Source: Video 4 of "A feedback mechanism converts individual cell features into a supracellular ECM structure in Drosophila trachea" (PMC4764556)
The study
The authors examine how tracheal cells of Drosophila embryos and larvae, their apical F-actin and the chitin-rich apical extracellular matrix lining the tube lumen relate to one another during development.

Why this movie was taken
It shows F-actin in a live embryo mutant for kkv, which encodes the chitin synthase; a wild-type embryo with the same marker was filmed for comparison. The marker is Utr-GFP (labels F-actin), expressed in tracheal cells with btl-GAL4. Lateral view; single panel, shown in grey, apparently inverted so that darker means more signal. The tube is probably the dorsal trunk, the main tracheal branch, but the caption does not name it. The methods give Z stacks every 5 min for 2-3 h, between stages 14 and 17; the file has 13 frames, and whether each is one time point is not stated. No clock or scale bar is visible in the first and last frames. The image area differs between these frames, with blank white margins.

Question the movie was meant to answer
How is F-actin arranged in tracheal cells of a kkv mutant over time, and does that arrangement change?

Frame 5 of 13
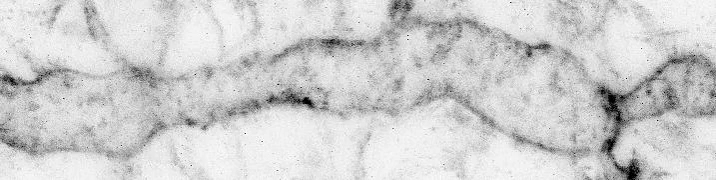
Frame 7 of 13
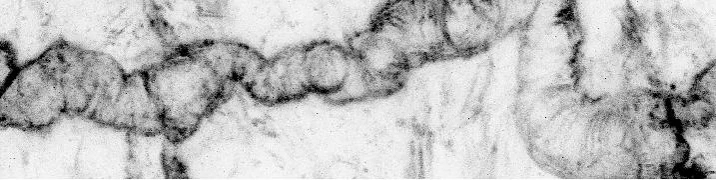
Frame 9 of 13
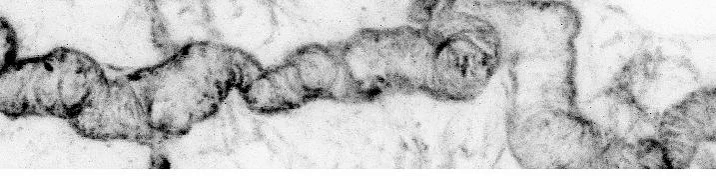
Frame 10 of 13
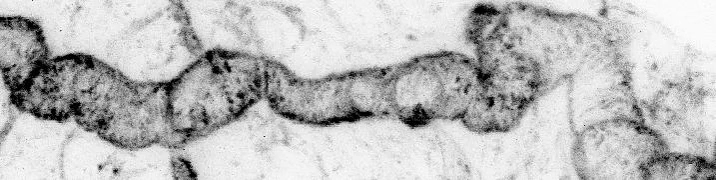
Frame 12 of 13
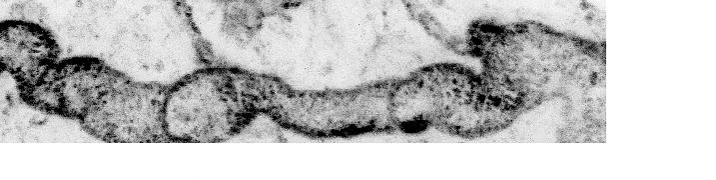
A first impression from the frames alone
Transverse actin streaks appear in different places in turn, then dissolve into dots. Seen: streaks across the axis are visible at the crest in frame 6, fan across the far loop in frame 7 and are strongest before the near side branch in frame 8. In the near stretches they mostly give way to curved lines, dots and clumps by frame 10. They are never traceable as regular rings. Inference: the cells may start parallel actin bundles without chitin but fail to stabilise them, which would place the matrix in maintenance rather than initiation of order. Equally, streaks may mark whichever wall is being compressed, since each site is close to strong bending. The shifting location favours neither reading decisively.

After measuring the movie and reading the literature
Chitin-less fly airway briefly shows crosswise actin stripes
In one fly embryo whose airway cannot make chitin, actin lines up in stripes across the tube and then loses them in most places measured, which the authors already reported, although stripes are still detectable in one limb in the frame that appears to be the one they print as showing them gone.

Wild-type tracheal tubes build regular actin rings that foreshadow the chitin ridges of the lumen. The question is what actin does without chitin synthase. One limit comes first: this movie has no membrane marker and is the only kkv embryo, so it cannot tell a bundle from a fold or show that the sequence repeats.

The streaks are real. Against 191 windows of ordinary tube texture (95% limit 1.66), transverse order appears and is then lost at 3 of 5 sites: the crest (2.69 in frame 6, 1.15 in frame 7), the near stretch (5.22 in frame 8, 1.62 in frame 10) and the stretch to its left (2.64, then 0.72). The same measure finds wild-type rings (2.47 in Video 3) and none in the three Blimp-1 frames measured. Fine contrast in the near stretch does not fall, so defocus does not explain the loss there.

Two of five sites do not fit cleanly. The mid stretch is inconclusive. The far loop and limb score in frame 7, are at null in frame 9, and score again in frames 10 and 11, in all four frame 11 placements, though one only at the limit. An earlier index did not detect the limb in frame 10. I did not track one piece of wall there, so the lines may have persisted or returned. The first reader's order is right for the crest, but near and far both first score in frame 7, and about 36 min appear to separate frames 5 and 7.

The best-supported account, at about even odds, is patchy, short-lived actin bundles that fail to stabilise. The main rival is wrinkling of the apical surface, because the near sites score while the tube is scalloped. Length readings are too rough to decide: the stretch looks longer once streaks fade, but it also read long in frame 7, when streaks were already present.

The source paper already reports the core result, that bundles form and then collapse, and infers that cuticle maintains but does not establish them. That is the nearest known work. A later paper describes unstable actin condensates in chitin-deficient trachea, which resembles the late clumps; another describes bundle disassembly during normal clearance, so age could contribute.

What is left is a small caution from one embryo. Bundle formation is patchier than 'formed normally' suggests, and transverse lines are still measurable near the Figure 6L arrow that marks their disappearance, if that panel is frame 11 as it appears. Cause and mechanism remain untested.

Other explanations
(1) Wrinkles of the apical surface in a shortening, coiling tube, about 35%. For: near and near-left score in frames 7-9, when the tube is scalloped, and are at or below the null limit by frame 10; the near stretch, read by eye on gridded frames, is about 77-80 px in frames 8-9 and 93-97 px in 10-11 (±5 px, projected, rotation not excluded; frame 7 read about 100 px yet already scores, which counts against). Against: the scalloped mid stretch is not clearly above null; the far limb scores in frames 10-11.
(2) Bundles gathered into view by compression: a mixture of the two above, not separable here.
(3) Change of focal plane, tube rotation or dropped time points, about 15%. For: large moves between frames and uneven sampling; only the projected movie is available. Against: fine contrast in the near stretch is not lost.
(4) Overlying streaks or display scaling: unlikely. Far-loop streaks fan with the tube and two outside patches score 0.29 and 0.78; but pixels darker than 30 grey levels rise from 0.01% to 3.9%, which may exaggerate late dots.

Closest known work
Nearest: PMC4764556 (opened; source): same embryo, same transient bundles, same maintenance inference. Left as new: the site-by-site scores and the still-detectable lines near the Figure 6L arrow.
PMC10808230 (opened, passages): cortical actin in a chitin-deficient mutant assembled into a large, unstable condensate, and it suggests membrane expansion may suppress such instability; resembles the late clumps, not the transverse stage.
PMC10564452 (opened, passages): transverse actin bundles disassemble during normal luminal clearance; chitin mutants cited for tube shape. This means some bundle loss may be normal with age.
PMC9894549 (opened, passages): Kkv stripes lost in exp reb mutants; nothing on transient actin in the passages read.
Hannezo et al. 2015: not opened; the source says it found dynamic movements of actin rings after aECM depletion.

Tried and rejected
Corrected since the first version: with a patch placed on it, the frame 6 crest is clearly above null, so 'crest first' stands; far-limb lines are no longer called persistent, because frame 9 is at null and patches are not tracked; the mid stretch is called inconclusive, not null.
The Gaussian-noise null was too lenient (limits about 1.2-1.7 by patch, against real-texture windows up to 1.88), so near frames 10-11 are now within the null. The structure-tensor index with autocorrelation was edge-sensitive. Spacing (about 8 px against 11 px in wild type) has few peaks and no scale. Frame correlation could not detect dropped frames. The right-hand tube in frame 9 looked streaked but scored 0.75 on an uncertain axis. All patches were placed by hand and not blind.

